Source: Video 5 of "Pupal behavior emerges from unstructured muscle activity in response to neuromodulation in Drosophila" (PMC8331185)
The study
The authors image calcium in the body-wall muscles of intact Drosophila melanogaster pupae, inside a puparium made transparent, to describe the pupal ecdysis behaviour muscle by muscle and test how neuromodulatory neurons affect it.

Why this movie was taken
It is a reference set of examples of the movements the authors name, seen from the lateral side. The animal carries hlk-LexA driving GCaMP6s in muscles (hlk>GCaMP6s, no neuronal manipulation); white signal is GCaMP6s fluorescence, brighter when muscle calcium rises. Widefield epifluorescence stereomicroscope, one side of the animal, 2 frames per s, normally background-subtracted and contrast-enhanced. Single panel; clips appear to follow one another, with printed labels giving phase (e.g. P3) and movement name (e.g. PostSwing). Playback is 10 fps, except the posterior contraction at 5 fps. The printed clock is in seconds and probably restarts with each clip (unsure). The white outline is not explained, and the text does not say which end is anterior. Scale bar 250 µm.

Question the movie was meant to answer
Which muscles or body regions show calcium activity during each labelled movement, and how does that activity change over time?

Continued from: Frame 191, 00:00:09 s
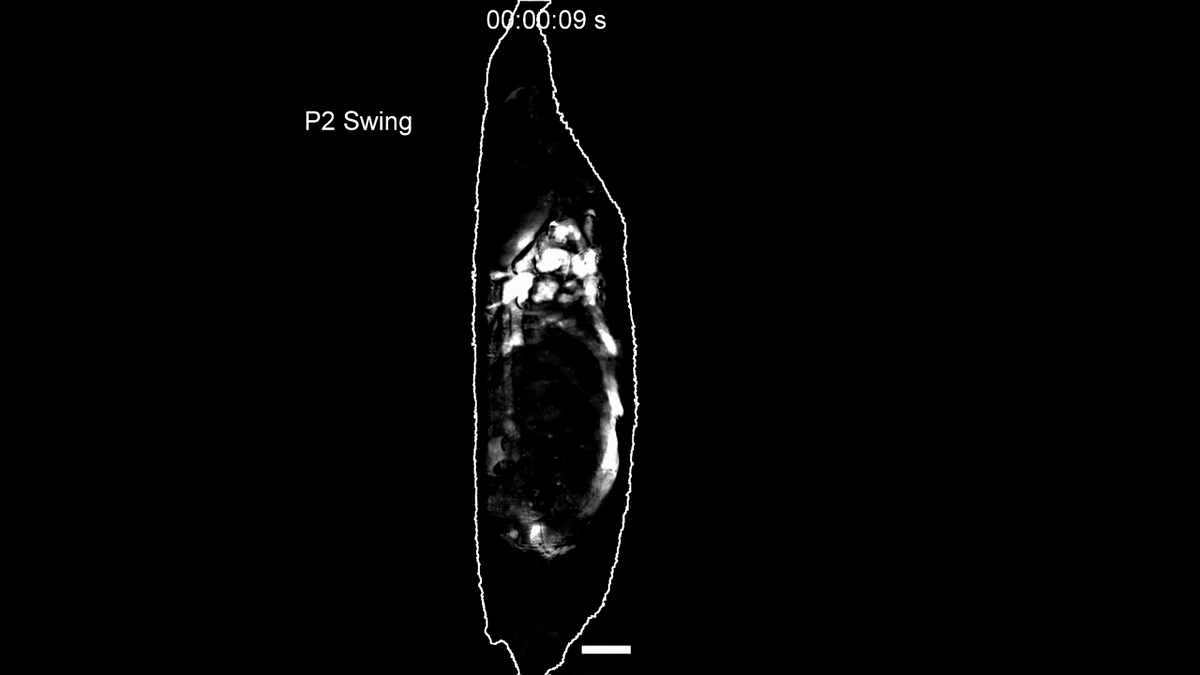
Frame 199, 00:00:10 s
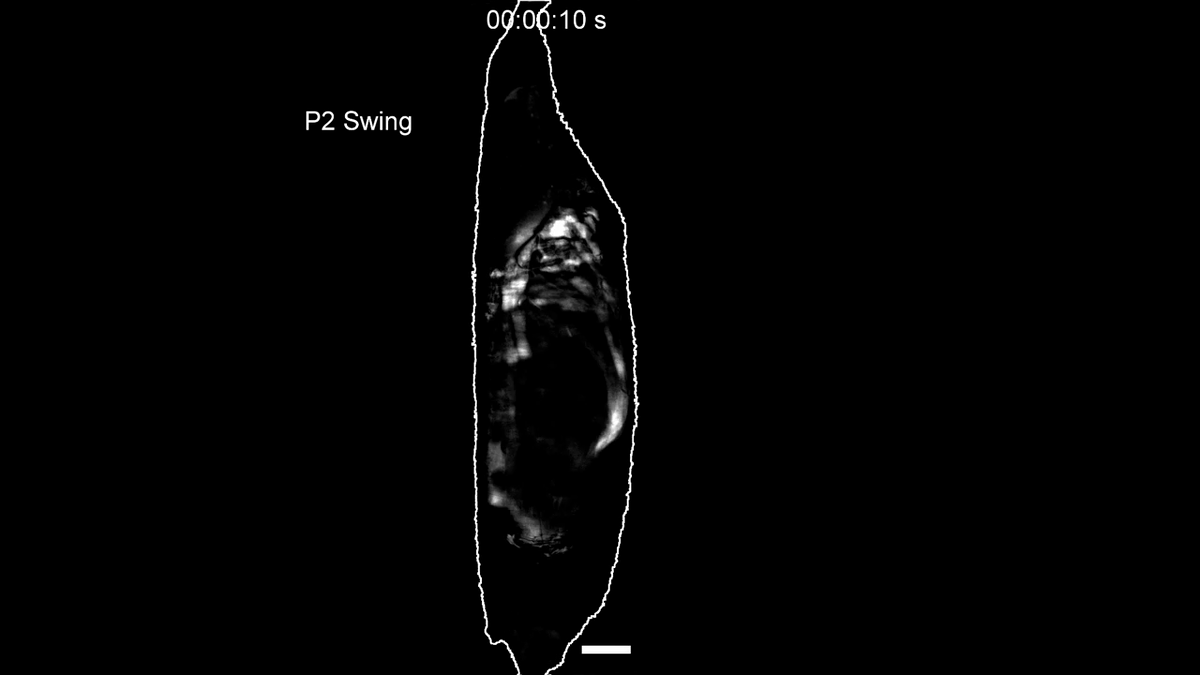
The Swing wave is now switching off at the far end, where muscles lose calcium and lengthen. The compact transverse groups dim and spread back into separate thin fibres, and the leading longitudinal block fades as well. Only a small cluster at the extreme far end stays intensely bright. The junction behind the block slides roughly 50 to 60 µm back toward the starting end, so tissue gathered by the wave is probably recoiling as tension falls, though GCaMP decay will make the release look slower than it is.

On the opposite flank, the longitudinals nearest the starting end dim first, leaving the brightest stretch nearer mid-body and curving inward at its trailing end. This is a brief drive that lasts longest nearer mid-body, and its transverse neighbours remain dark, so it stays confined to one flank. Meanwhile signal near the starting end shifts toward the first flank, where a small patch brightens. The terminal segments are probably bending or turning that way, although early recruitment for another swing is possible.

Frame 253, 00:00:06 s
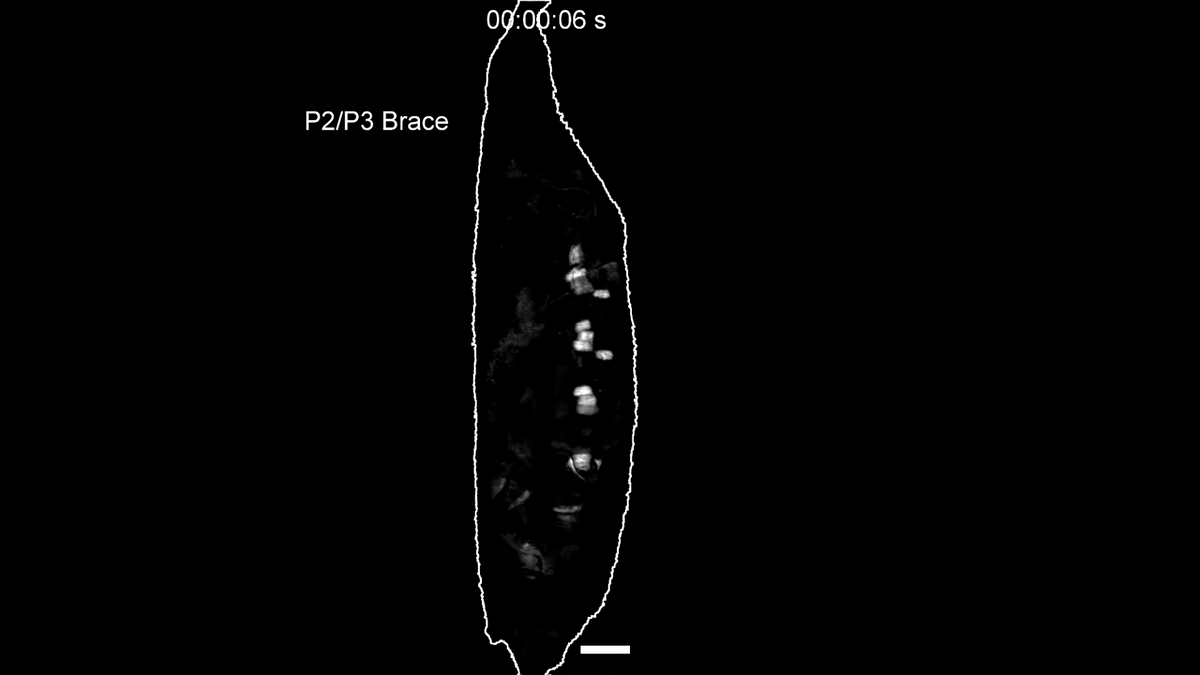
The Swing fades out by 12 s. The opposite flank's longitudinals dim and only a few transverse fibres near the starting end light up, so no second full wave follows within this clip and the late flank signal was a brief, local drive.

In the next clip, P2/P3 Brace, the pupa drives transverse muscles in segment after segment while its longitudinal muscles stay almost silent. Groups of about three parallel fibres, some with an offset fourth, are probably lateral transverse muscles. Those nearest the far end brighten first and shorten by about half by 3 s. The next group follows at 3 to 6 s, and another begins to appear at 6 s, so six groups are then lit in a row about 1.3 mm long.

Recruitment therefore runs opposite to the Swing, and muscles already recruited stay short and bright. Because they do not lengthen again, slow GCaMP decay alone cannot explain this. Motor neurons are probably firing tonically, narrowing and stiffening the body wall, perhaps to hold haemolymph pressure. Weak patches near the starting end also brighten by 6 s.

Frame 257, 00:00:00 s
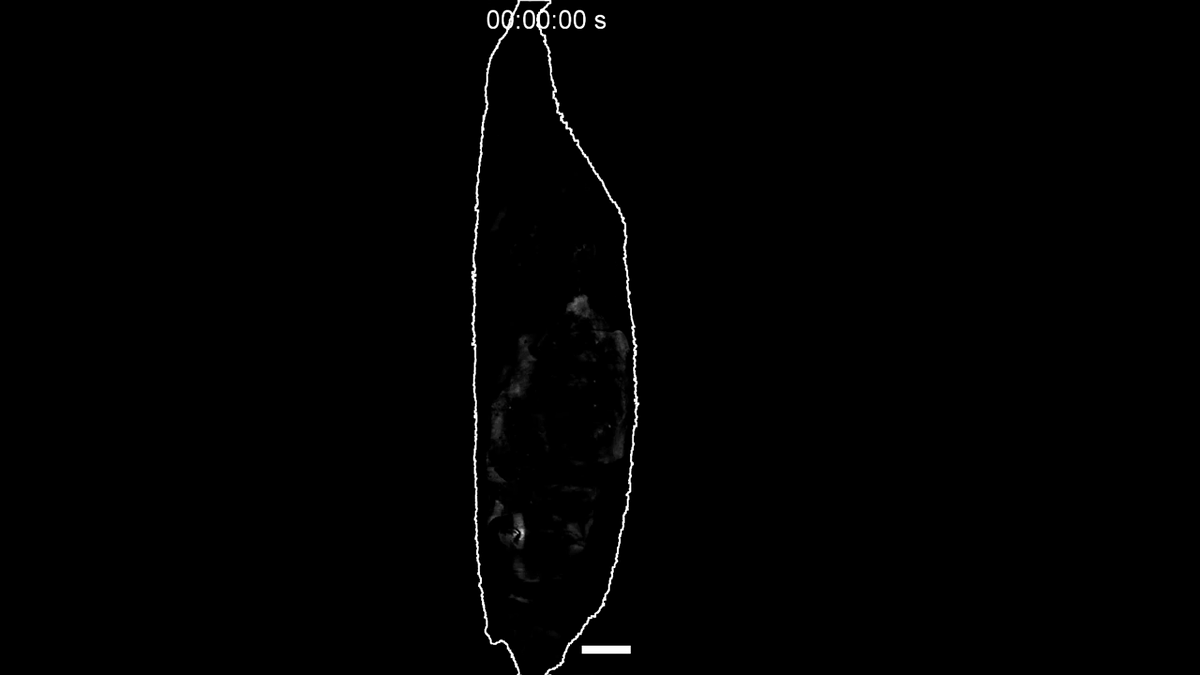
The pupa is in a low-activity state at the start of a new, unlabelled clip. The clock has restarted, so the loss of signal since the Brace is a cut and does not show muscles relaxing. The transverse groups that were short and intensely bright are now dark, with no comparable row of active fibres. The outline is almost unchanged, so this is probably the same animal in its rigid puparium. If so, the Brace signal was a temporary motor state, not a permanently high baseline in those muscles.

What remains is faint longitudinal strips along both flanks, a dim patch at the far end of the visible musculature and a small brighter spot near the starting end. These could be resting calcium, decaying transients or the first recruitment of another movement.

The visible muscle signal now stops roughly 250 µm short of where the far-end Brace group lay. The abdomen may have shifted or shortened toward the starting end, perhaps later in ecdysis, but silent muscles beyond the patch would look the same.

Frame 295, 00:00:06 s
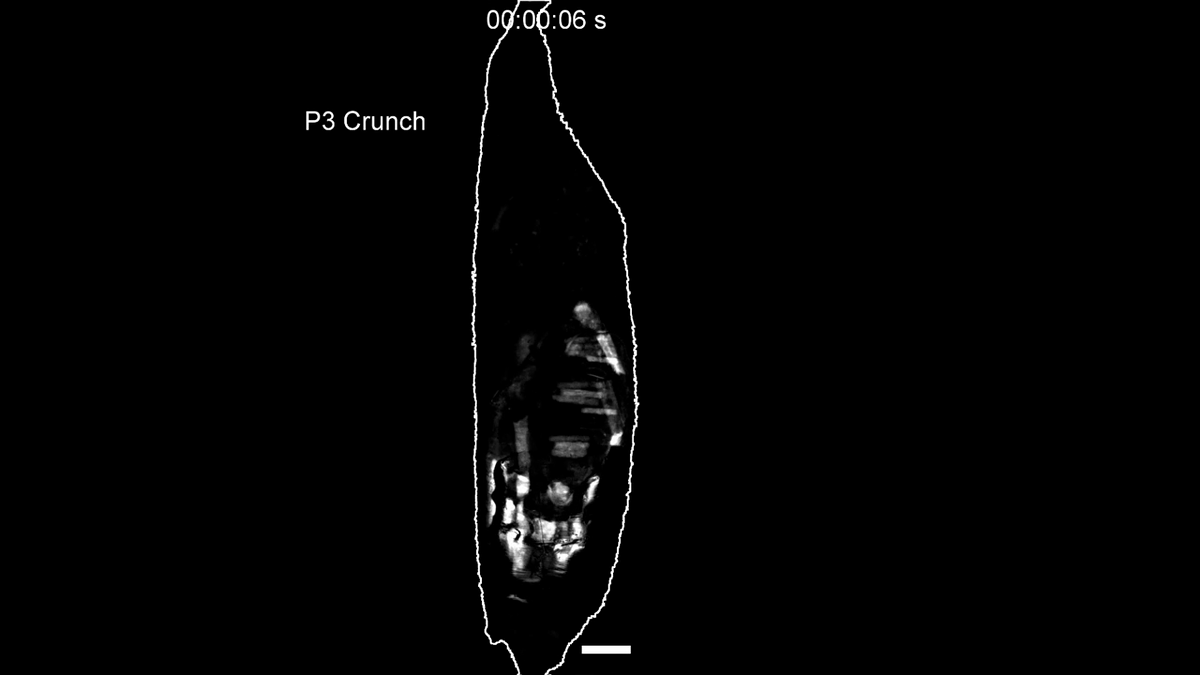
The pupa performs the P3 Crunch by co-contracting longitudinal and transverse muscles in the segments near the starting end, then holding them. Calcium rises there first on one flank within 1 s, and by 3 s both flanks and the wall between them are bright. The next longitudinal muscle shortens by roughly a third, and its transverse group bunches by about 40%. From 3 to 4 s the pattern there barely changes, and these muscles remain bright and short at 6 s, suggesting sustained drive that compresses these segments rather than a passing wave as in Swing.

Transverse fibres at the far end brighten from 2 to 3 s, and from about 4 s longitudinal muscles on the flank beside them become intensely bright too. Two mid-body transverse groups join by 5 to 6 s, as does the next longitudinal muscle toward mid-body on the other flank. Drive thus enters from both ends, leaving mid-body last, probably stiffening the wall and confining haemolymph.

The lit transverse groups can be matched to the Brace row by their form: one compact, two with an offset fibre, one without, one rounded. The first three lie about 300 µm nearer the starting end than in the Brace and the rounded one about 150 µm, so the abdomen has moved back and shortened, and no missing silent group is needed.

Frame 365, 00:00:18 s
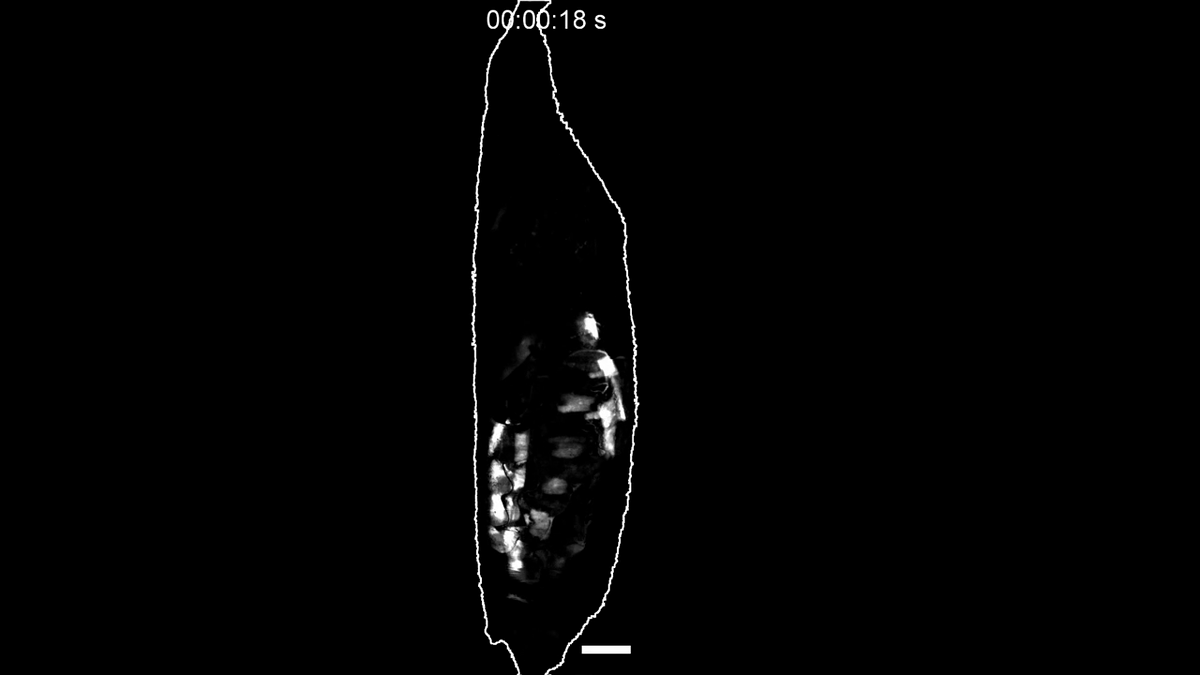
The Crunch becomes lopsided: longitudinal muscles on one flank stay driven while those opposite release near the starting end and activate farther along. On the holding flank the muscle just joining at 6 s becomes intense by 8 to 10 s and shortens by about a third. Its outer neighbour joins from about 14 s, so recruitment creeps toward mid-body over seconds while muscles behind stay contracted. Opposite, the longitudinal muscle near the starting end and adjoining transverse fibres fade mostly by 12 to 14 s, while the already bright far longitudinals stay driven and mid-body ones strengthen. The hold on the segments nearest the starting end therefore lasts mainly on one flank.

Transverse groups persist but weaken slowly, suggesting lasting wall tone. The far-end groups are drawn only about 40 to 60 µm toward the starting end and the rounded group behind mid-body about 10 µm, so the abdomen is being compressed lengthwise by a small amount. This probably pressurises haemolymph and bends opposite ends of the abdomen to different sides, though some turning is possible. By 18 s the inner longitudinal muscle dims, but the contraction has not ended.

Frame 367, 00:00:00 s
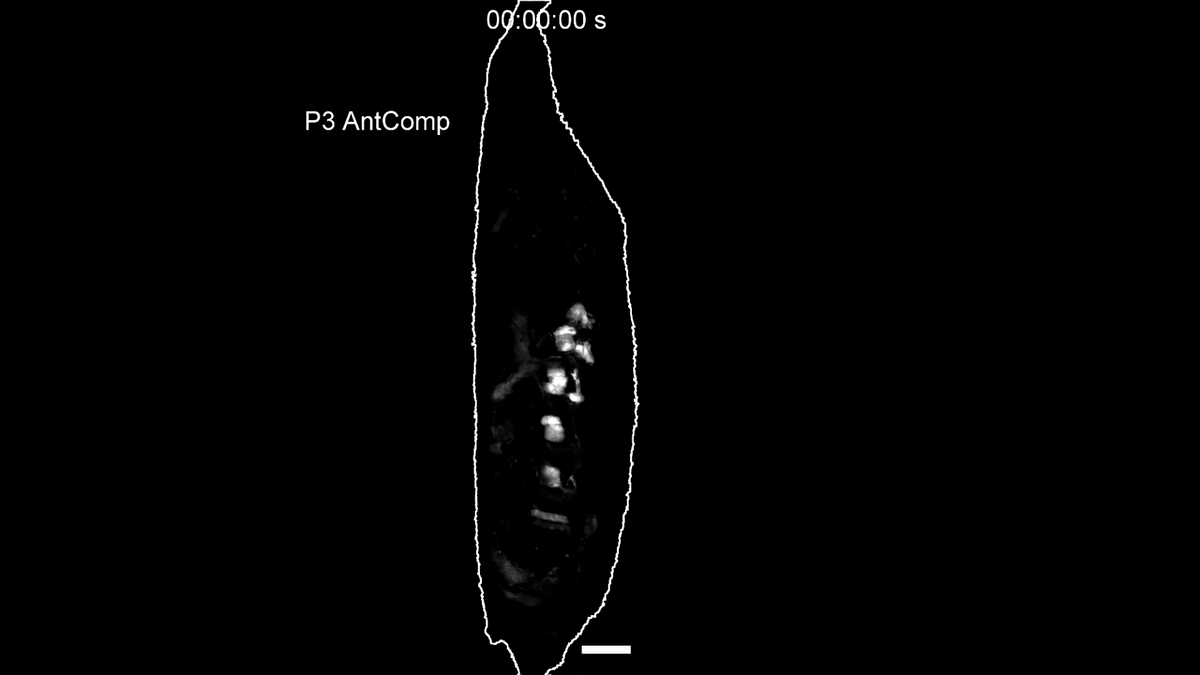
The pupa has its transverse muscles contracted in segment after segment while its longitudinals are nearly silent, at the start of a new clip labelled P3 AntComp, presumably anterior compression. The clock has restarted, so the loss of the Crunch's flank activity is a cut, not relaxation.

Transverse groups from the far end to mid-body are bright and bunched. The next group toward the starting end is dim, and its fibres are nearly twice as long, so it is probably still relaxed. This gradient suggests recruitment from the far end, as in Brace, but one frame cannot show the order. Small fibres beside the far groups are also active, while a branched band on the opposite flank is only faint.

If the label means anterior, this concentration supports the far end being the head end, agreeing with the Swing's direction. Circumferential squeezing there probably raises haemolymph pressure. Six transverse groups form the same series as in the Brace, but the row is now about 1.0 mm long instead of 1.3 mm: the most anterior groups lie about 300 µm farther back and the rearmost only about 40 µm. The abdomen has therefore been shortened mainly from its front, by its posture in this phase, the present squeeze or both.

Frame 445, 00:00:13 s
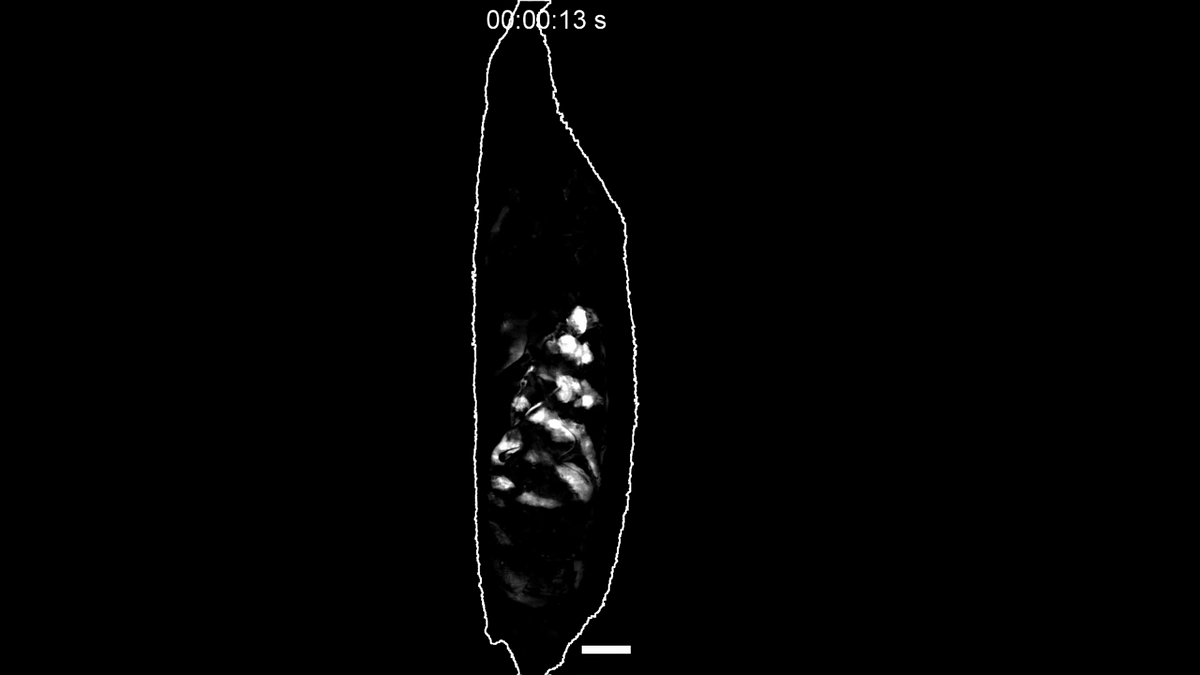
The pupa turns the transverse squeeze into anterior compression by adding oblique and crossing muscles, then holding the contraction. One muscle on the opposite flank brightens at the level of the far groups by 2 s. Curved and spindle-shaped fibres, most lying obliquely or across the body axis, then light over the wall by 4 s, and by 6 s the pattern reaches mid-body, with a few more nearly lengthwise fibres along one flank. Lateral transverse groups again lead, and recruitment runs from the far end toward mid-body. Neighbouring transverse groups change their spacing by no more than about a tenth, so the added drive narrows and stiffens these segments more than it shortens them.

From 8 to 13 s the pattern barely changes, suggesting tonic motor firing. Segments nearer the starting end remain largely dark, so haemolymph is probably pressed from the contracted region into slack parts. In other work the head everts within a few minutes of the start of swinging (PMC4581697) and the legs lengthen afterwards (PMC2942807), so in this later phase the pressure may help extend appendages; none of this is visible here.

I earlier read the dim mid-body pair as next in line, but it fades by 4 s, so its calcium was falling; a band lighting nearby by 6 s may be another muscle.

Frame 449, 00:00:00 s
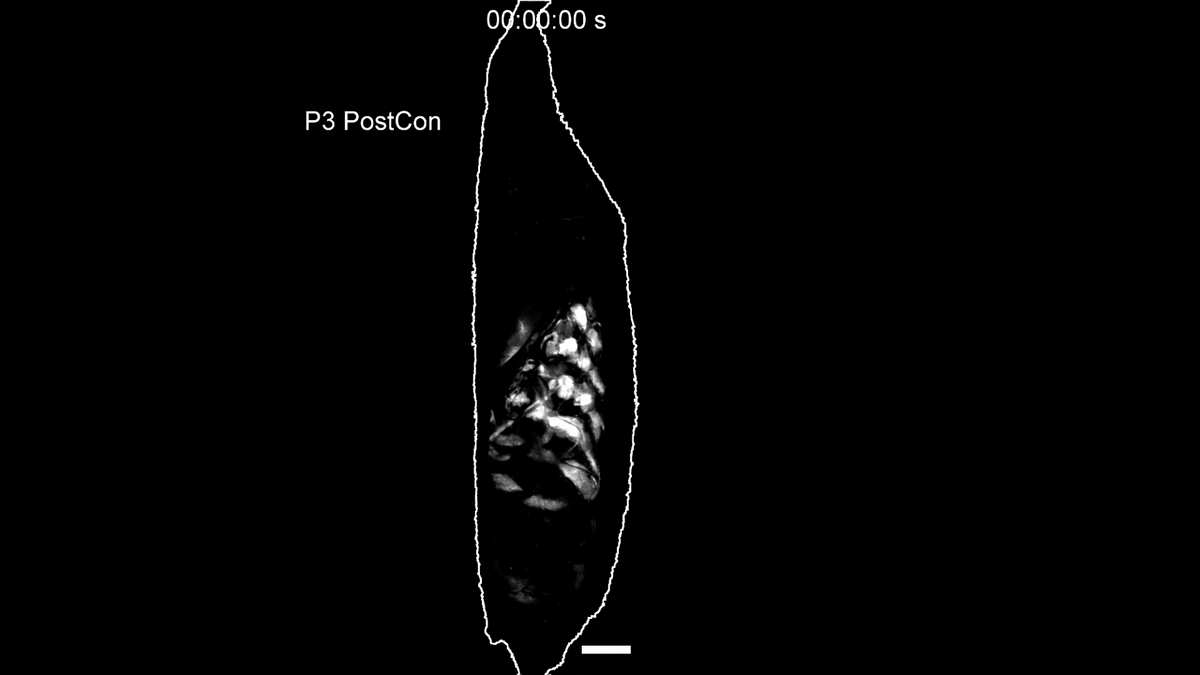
The pupa starts the clip labelled P3 PostCon, presumably a posterior contraction, with its anterior-compression musculature already engaged and the segments expected to do the named movement still silent. The clock has restarted, but the same transverse groups and mid-body fibres are bright and bunched in almost the same places as at the end of AntComp. This is therefore probably the same animal shortly afterward, and the squeeze looks like a sustained posture from which the next movement is launched.

Some drive differs: a chain of spindle-shaped muscles is now lit along the flank beside the transverse groups, while the folded block on the other flank is replaced by dimmer, separate fibres. Drive may have been redistributed between the flanks, though slight turning could also do this.

Toward the starting end, muscles are nearly dark apart from a faint patch. If that end is posterior, calcium should rise there next, probably pushing haemolymph forward against an already stiffened wall.

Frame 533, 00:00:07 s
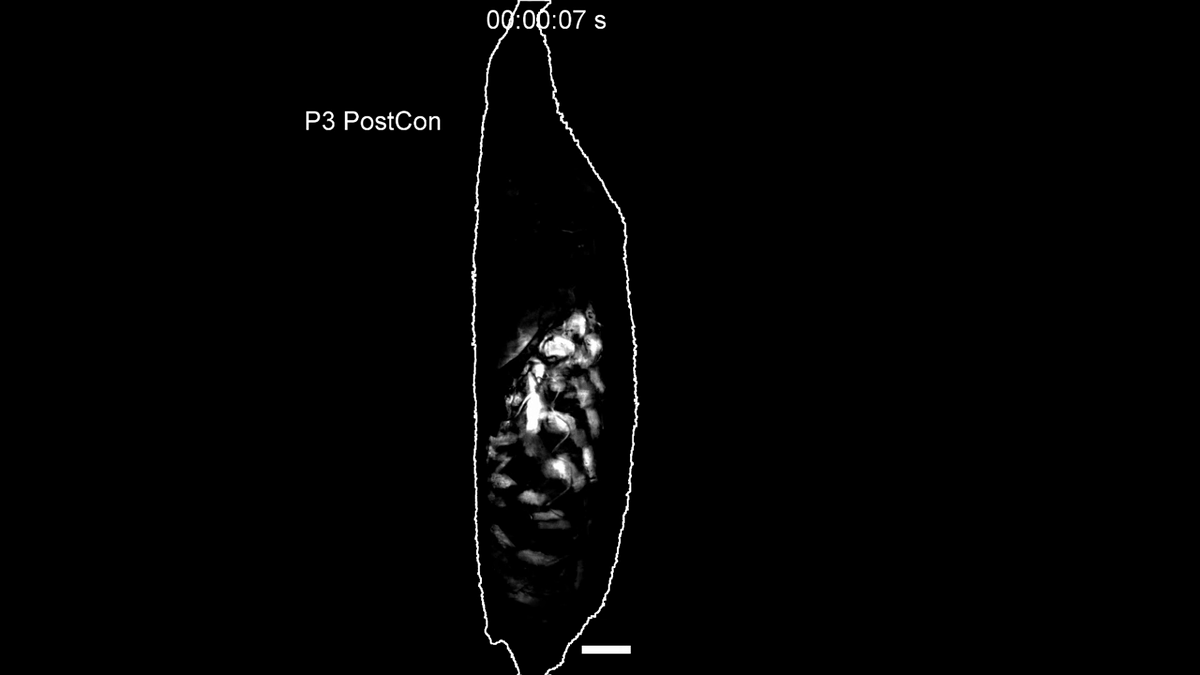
The pupa begins the posterior contraction by adding one strong longitudinal muscle at mid-body and then recruiting segments nearer the presumed posterior end. The longitudinal muscle lights at about 2 s, becomes intensely bright by 3 s and stays so through 7 s, suggesting sustained motor drive. Next to the mid-body transverse groups, a broad fan of fibres brightens and bunches by roughly a third between 4 and 7 s. Farther back, thin flank and transverse strips appear faintly at 2 to 3 s and strengthen, while a fibre pair between them and the fan lights only by 7 s, so this is not a simple segment-by-segment wave.

My expectation of rising posterior calcium holds, but the signal is still weak there. The squeeze is also less fixed than I suggested: the most anterior group stays bright and compact, but the one behind it dims and spreads by 3 s. Drive is probably shifting backward while an anterior hold persists, beginning to compress the posterior haemolymph, although no forward body displacement is evident yet.

